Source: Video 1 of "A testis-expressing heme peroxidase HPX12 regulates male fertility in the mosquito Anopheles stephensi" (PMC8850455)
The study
The authors inject double-stranded RNA into the thorax of 1-2-day-old male Anopheles stephensi to knock down HPX12 (dsLacZ as control), then examine the male reproductive organ (testis, seminal vesicles, male accessory glands), the sperm, and fertility after mating.

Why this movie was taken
It belongs to a set of live clips (Videos 1-6) cited with the figure on reproductive organ appearance and sperm movement. Organs were freshly dissected in saline and, for sperm, pressed gently under a coverslip to release them. The caption gives only the video number, so it is unsure whether this is a control or a knockdown male and which part of the organ is in view. Single panel, transmitted light (the paper mentions phase contrast and 10x/40x/100x objectives; which was used here is not stated). No fluorescent marker; colour carries no label. The bar reads 100 px; its physical length and the frame interval are not given. The field of view differs between the first and last frames.

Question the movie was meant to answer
What does the dissected reproductive tissue look like, and is there any movement of sperm or the surrounding fluid?

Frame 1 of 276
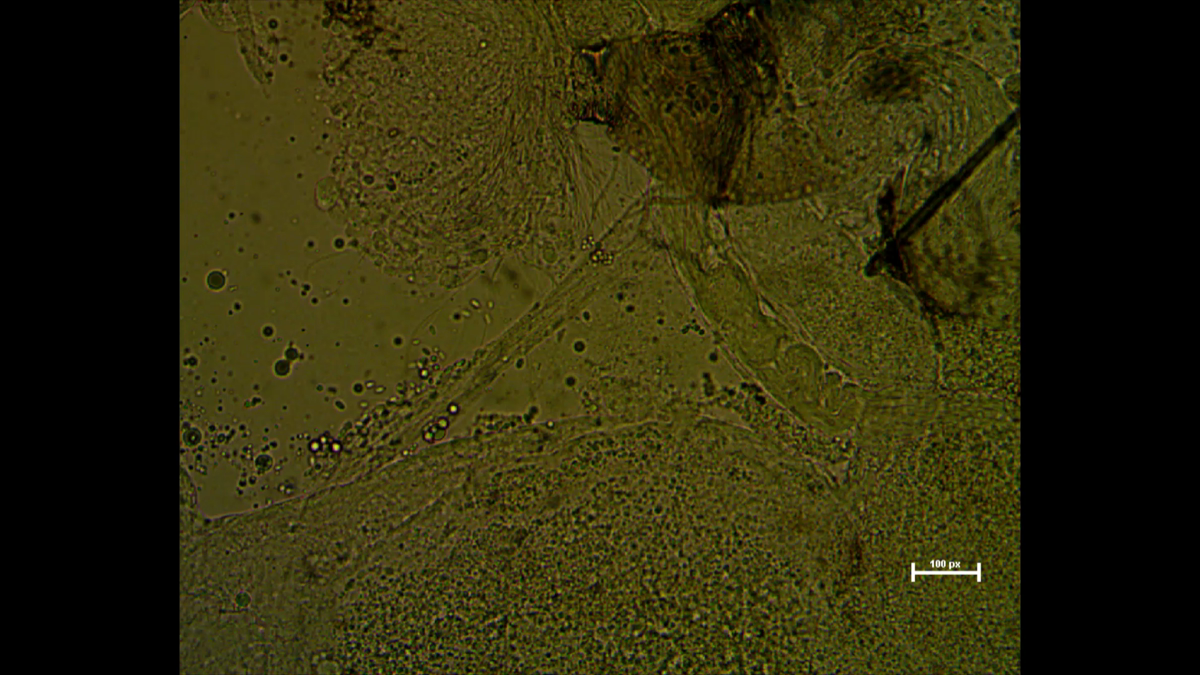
The male mosquito's reproductive organ makes, stores and delivers sperm. Testes produce sperm in cysts, vasa deferentia carry them to the seminal vesicles, and the paired accessory glands add secretory proteins. Muscular contraction then drives the mixture down the ejaculatory duct at mating. HPX12 is a heme peroxidase, an enzyme family that uses hydrogen peroxide, so its loss might disturb the redox conditions sperm depend on. The study asks whether silencing it alters these organs or their sperm; this clip could be from either group.

Here the tissue is freshly dissected and flattened. Two large lobes are packed with fine granules inside a smooth boundary, as expected of accessory glands full of secretion, though that identity is probable rather than certain. Between them a walled tube with folded contents runs up to pigmented cuticle, near which a stout bristle-like rod lies. It is probably the ejaculatory duct, but hindgut is possible. A thin fibrous strand, perhaps muscle or a stretched duct, crosses the gap, and round droplets float in the saline, probably lipid or secretion spilled from damaged cells.

The ragged, partly fibrous mass beside the cuticle sends out at least two hair-thin threads: one leaves its frayed edge, loops through the saline and turns back, and the other arcs from its underside toward the strand. They are probably sperm tails, since mosquito sperm are long threads (about 335 µm in Aedes aegypti, PMC12217529), but muscle fibres or tracheoles are possible. One frame cannot show whether anything moves.

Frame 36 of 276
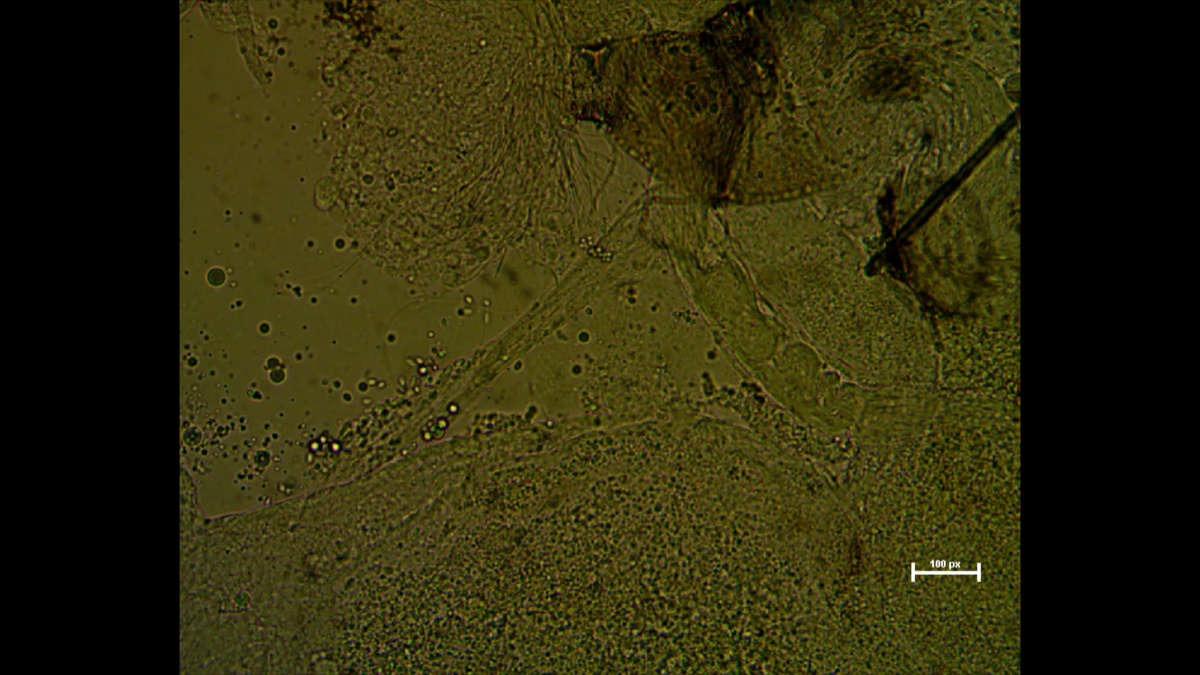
The two probable sperm tails are slowly changing shape in moving fluid. The first, a wide loop at the frayed edge of the ragged mass, is closing: its outer limb swings down toward the other until the two lie almost together, and the folded end moves a little further into the saline. The second, arching from the underside of the mass toward the strand, bows outward by about a third of the scale bar's length. Each change runs one way with no returning stroke, so flexible threads carried by flow or springing free of tension in the tissue explain it better than a beating flagellum, although a fast beat could be missed.

Free droplets show that the saline does flow, and along different paths. Some drift slightly away from the strand, a touching pair pivots as it goes, and droplets between strand and large lobe creep toward the cuticle. Settling of the pressed preparation or evaporation probably drives this. The tissue is nearly but not fully anchored: the walled tube and the fibrils of the mass creep a little, far less than the droplets. Neither tube nor lobes show a contraction or discharge.

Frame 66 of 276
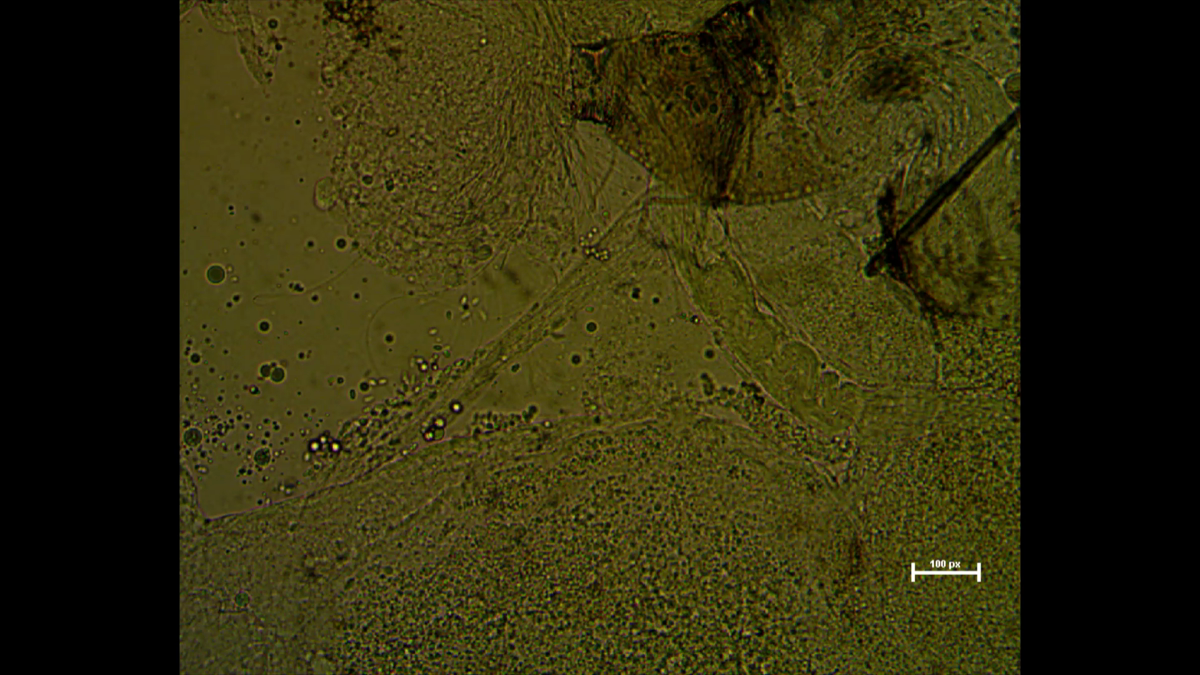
Both probable sperm tails are still being drawn out into the saline, but no new one is freed. The first has become a tight hairpin, its two limbs lying side by side, and the folded end advances further from the ragged mass by about a third of the scale bar's length. The second keeps its attachment near the underside of the mass and bows further toward the open saline by about a quarter of the bar. Two long, flexible threads from the same edge strengthen the idea that this tissue holds sperm, although the edge of a torn cyst membrane, tracheoles or loose muscle fibres remain possible.

Neither filament shows a travelling wave or a returning bend, so slow drift in the fluid could explain both, though a beat faster than the sampling would be missed. Passive flow clearly continues: droplets between strand and lobe still move toward the cuticle, and the touching pair pivots further. The walled tube and granular lobes show no contraction or discharge.

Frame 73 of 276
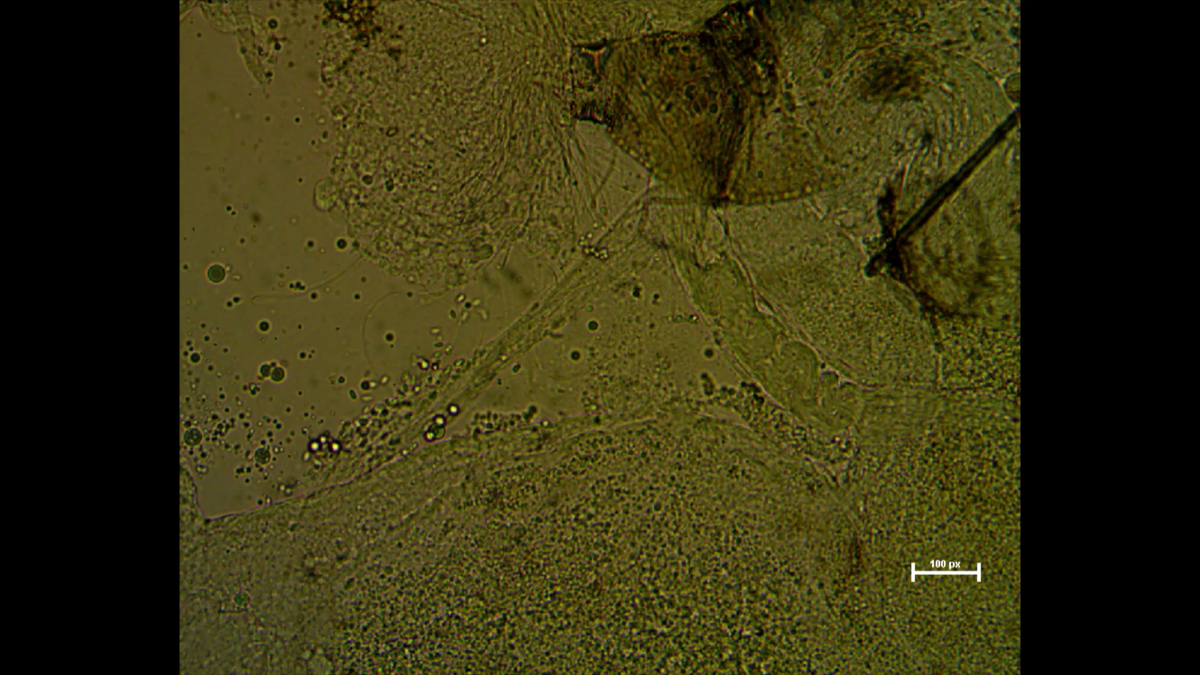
The system moves only slightly over this short interval, and the two probable sperm tails are the most telling part of it. The first keeps its path from the frayed edge into the saline, with its far end still folded in a narrow hairpin. The second bows a little further outward, continuing its earlier slow movement in the same direction. The scene brightens meanwhile, so the filaments' stronger contrast is not a biological change. A vigorously beating flagellum should have bent back and forth, so both filaments are probably passive here. Immotile sperm, tails still trapped in the tissue and non-sperm fibres all remain possible, and a small or very fast beat could be missed.

The fluid is nearly still as well: droplets between the strand and the large lobe shift only slightly, and the touching pair barely moves. The walled tube and granular lobes show no contraction or release.

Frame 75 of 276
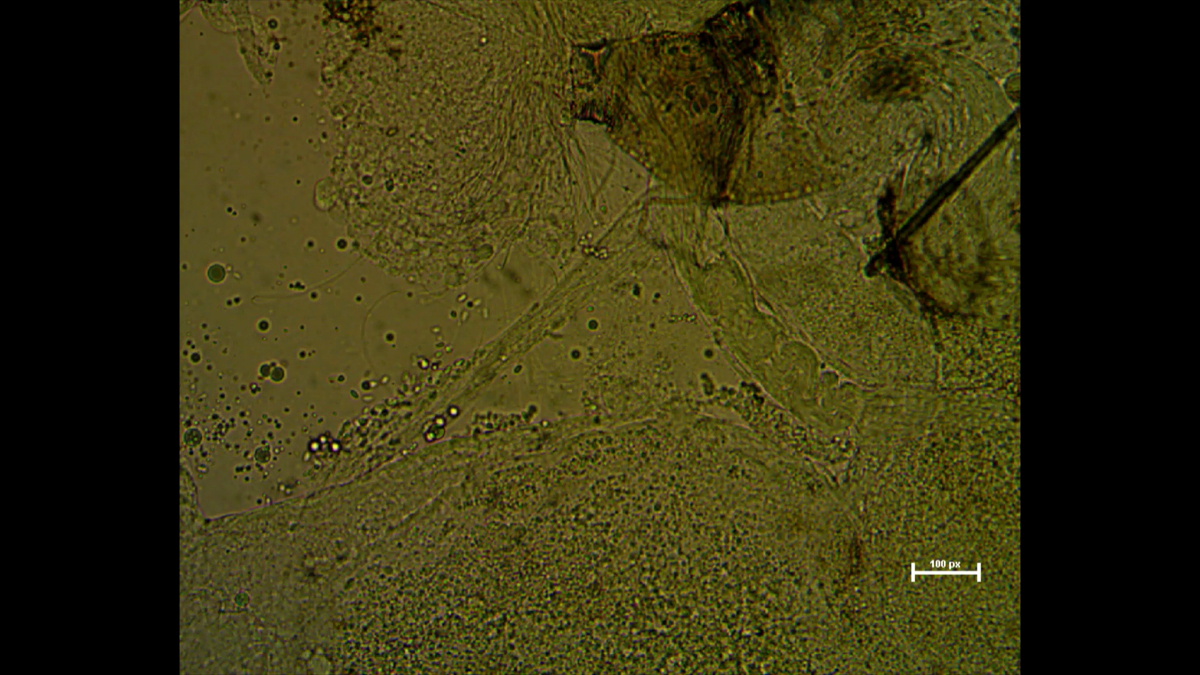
The preparation is essentially at rest over these two frames. Both probable sperm tails keep their shape: the first still ends in its narrow hairpin, and the second still arcs beneath the ragged mass. This fits passive filaments held at their bases, but the interval is too short to rule out slow bending, and a beat that returned to the same phase would be missed.

Droplets beside the filaments also stay in place, including the touching pair, so neither a current nor a beating tail is measurably stirring the saline here. Some small oval bodies near the fibrous strand shift or tilt very slightly, most likely from Brownian jostling or residual flow. They could be cell fragments, secretion or microbes, and they show no directed swimming. The walled tube and granular lobes neither contract nor discharge.

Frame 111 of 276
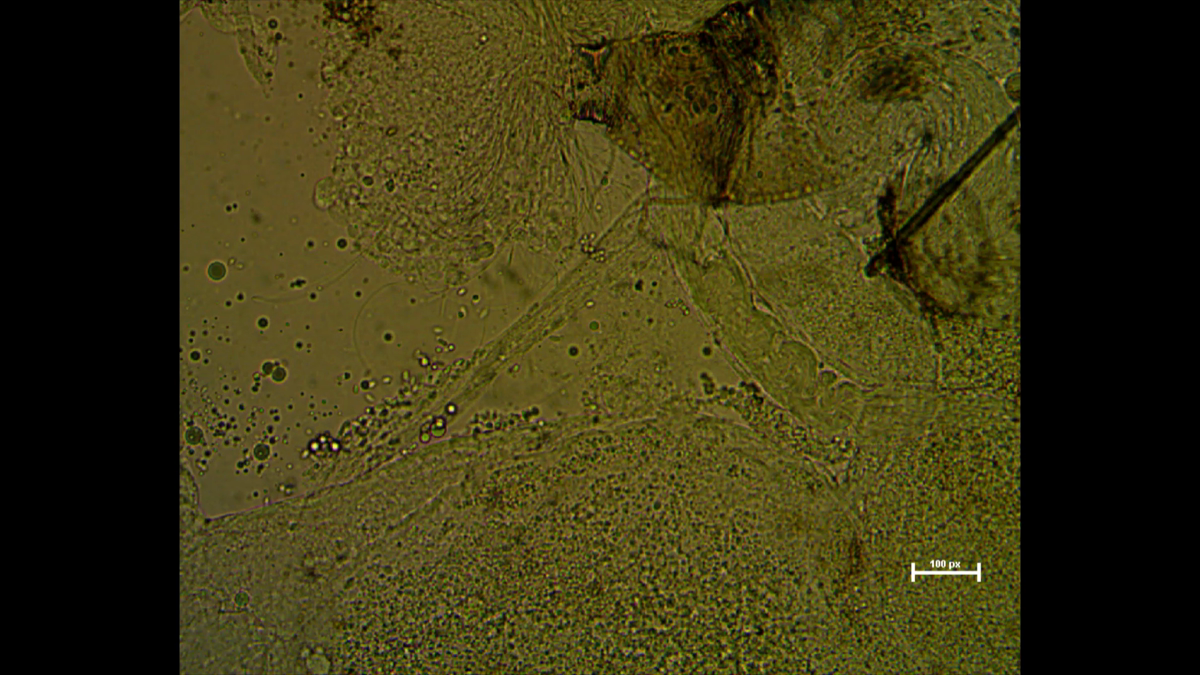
The preparation is still drifting slowly, and the two probable sperm tails respond differently. The second tail bows further outward from beneath the ragged mass early in the interval, then holds its wider arc. The first keeps its path and narrow hairpin end. A one-way change that settles, with no travelling bend, fits a flexible thread pushed by weak flow or released from tension in the tissue better than an actively beating flagellum, although very fast beating could still be missed.

The saline supports this: the touching droplets pivot slightly, and droplets between strand and lobe shift only a little and not all the same way, so no strong current is present. Small oval bodies near the strand change position and tilt individually, probably by Brownian jostling; whether any are living microbes is unclear. The walled tube does not visibly contract and the granular lobes release nothing, so muscle action is an unlikely source of the movement here.

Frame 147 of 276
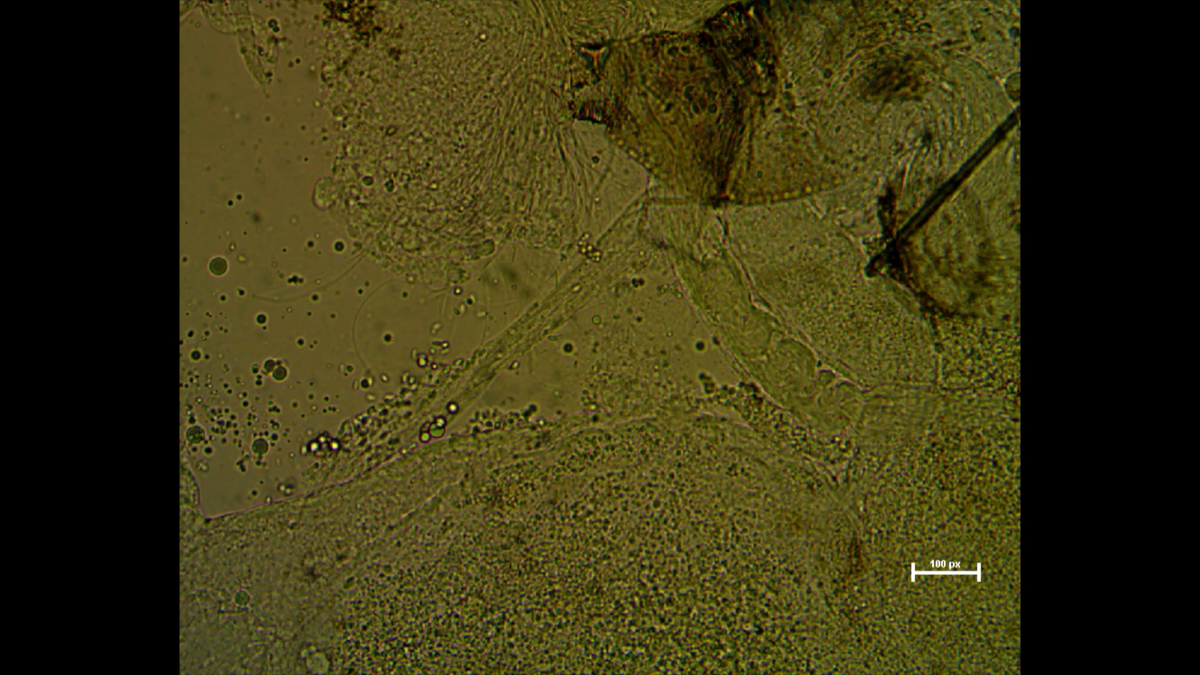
Slow creep in fluid and tissue accounts for the motion, and it is clearest in the narrow gap between the ragged mass and the pigmented cuticle. A small dark droplet there moves steadily further into the gap, while droplets between strand and lobe creep only slightly and free droplets in the open saline shift by small, unequal amounts. Such uneven flow fits fluid slowly redistributing in a flattened preparation, and the droplets remain passive tracers.

The first probable sperm tail loosens: the two limbs of its hairpin separate gradually into a narrow loop while the folded end stays put. The second holds the wide arc it had reached. Slow opening without a returning stroke fits relaxation or drift of an anchored thread, though fast, small beats could be missed. The fibrils of the ragged mass still converge toward the cuticle and slide slightly in that direction, compatible with bundled sperm tails, but muscle fibres remain possible. The walled tube also creeps slightly toward the strand without any travelling constriction, so settling of the pressed tissue is likelier than contraction.

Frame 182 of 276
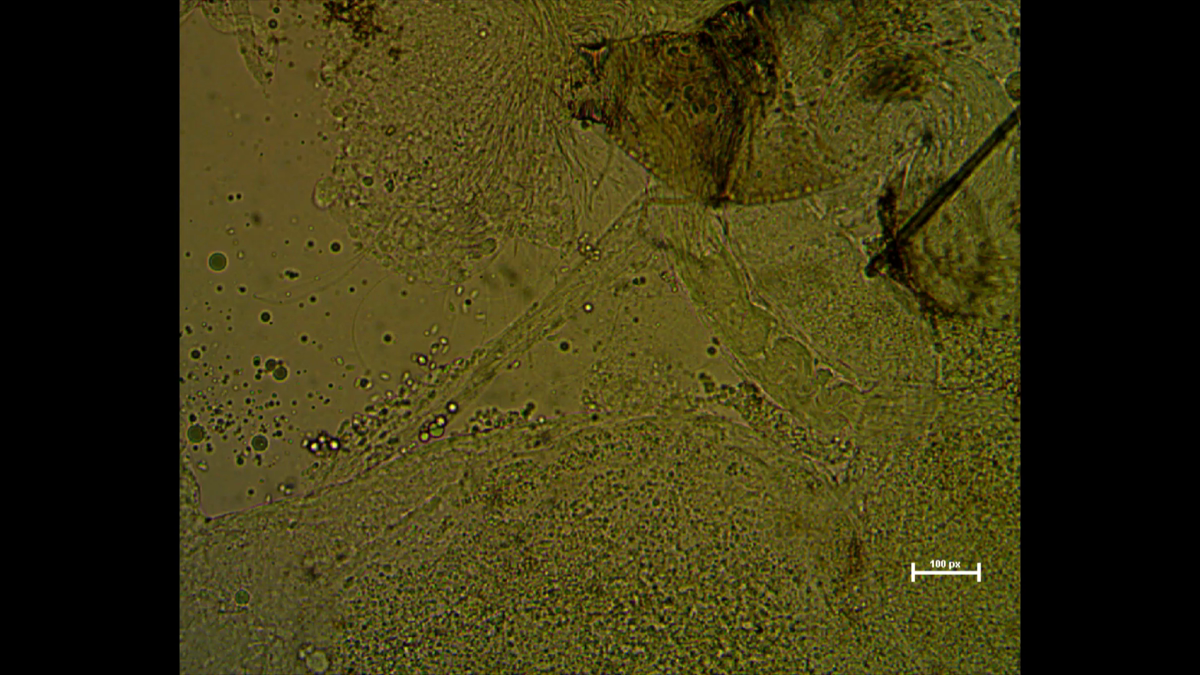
The fluid trapped around the organ is still moving slowly, and its droplets travel in different directions and depths. The dark droplet in the gap between the ragged mass and the pigmented cuticle advances at an even pace, faster than before, until it reaches the cuticle's dark edge. Such steady passage fits slow drainage through a narrow channel better than pulses from a contracting duct. Between strand and lobe, one droplet creeps toward the strand and turns bright-centred while its neighbours keep their contrast, so it has probably changed depth, perhaps as buoyant lipid.

The droplet beside the walled tube first nears the cuticle, then swings back and settles against the tube wall. From about frame 161 a fine thread trails from it across the pocket, later lying nearer the lobe. It resembles the probable sperm tails and may tug the droplet, but whether thread or current moves the other is not shown.

At the ragged mass, the first probable tail's loop stays open or widens slightly and the second keeps its arc, with no visible beat. No sperm swims free, the small oval bodies only jostle locally, the tube shows no travelling constriction, and the granular lobes release nothing.

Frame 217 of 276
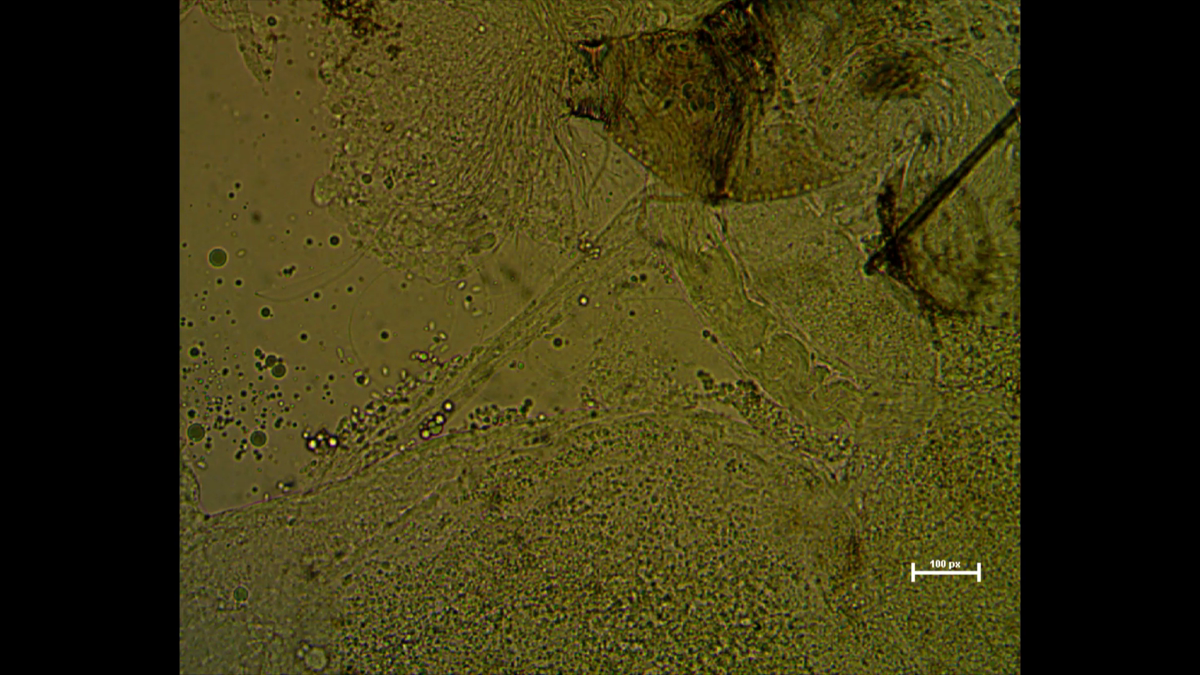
A hair-thin thread sweeps slowly through the triangular pocket between strand, walled tube and large lobe, the largest shape change now visible. Having lain near the lobe, it arches from the droplet beside the tube by frame 210 and bows further toward the cuticle by frame 217. That droplet rests against the tube wall until about frame 198, then steps and drifts toward the cuticle with the thread. A second fine line crosses the pocket nearer the cuticle and may be another part of the same thread. It is probably a loose sperm tail. Its slow sweep, with no repeated bend, fits drift in a weak current, but an occasional active bend cannot be excluded.

The bright-centred droplet and its dark neighbour still creep toward the strand. Free droplets in the open saline hardly move, and the probable tails at the ragged mass stay anchored, the first as an open narrow loop and the second in its arc after a small outward shift. The tube's folds show no travelling constriction and the granular lobes stay closed. From about frame 209 the whole preparation begins to shift slightly together, which is not tissue movement.

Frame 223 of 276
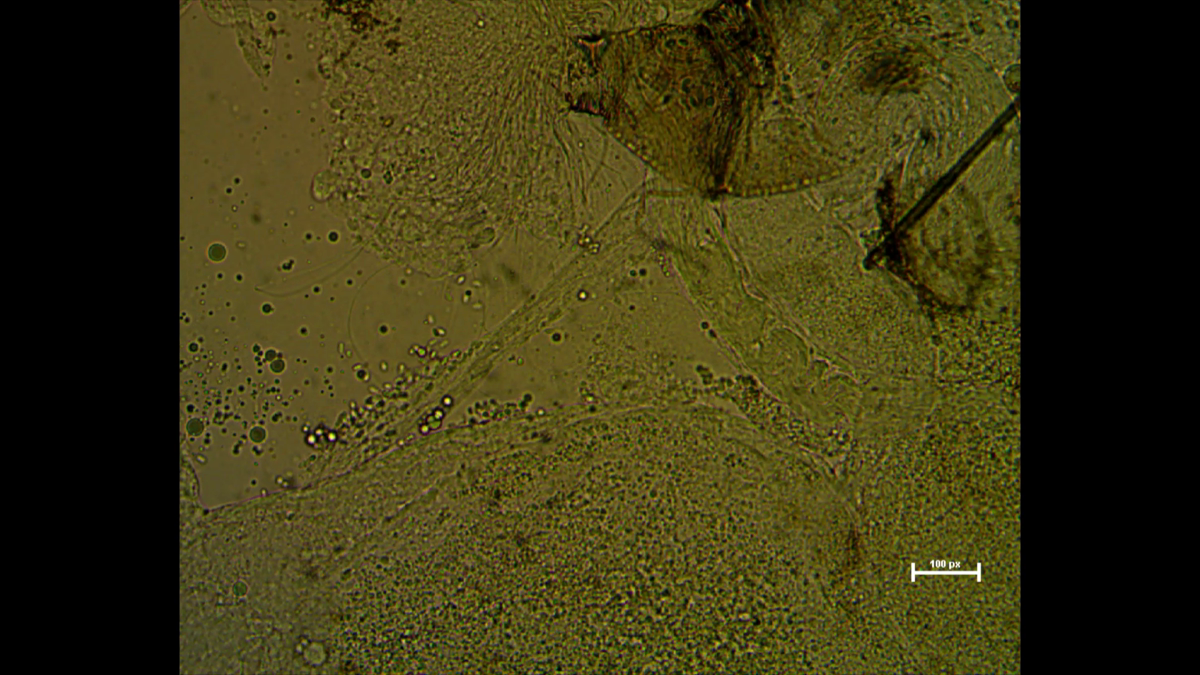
The organ and the saline around it shift slightly together over this short interval, so most of the displacement reflects the whole preparation or the field moving rather than tissue contracting. The cuticle, granular lobes, strand and most free droplets share nearly the same small displacement and keep their spacing. The droplet beside the walled tube moves a little further than its surroundings, still toward the cuticle. A fine thread still meets it early in the interval, so either a weak current in that pocket or the thread's own slow movement could carry it.

Both probable sperm tails at the ragged mass keep their form, the first as a narrow open loop folded at its far end and the second still arched, and neither shows a bend of its own. Being carried along without changing shape again fits passive, anchored filaments, though small, fast beats could be missed. The fibrils beside the cuticle look crisper, but a slight focus change explains this as well as tension would. The walled tube shows no constriction, and no secretion or swimming sperm emerges.

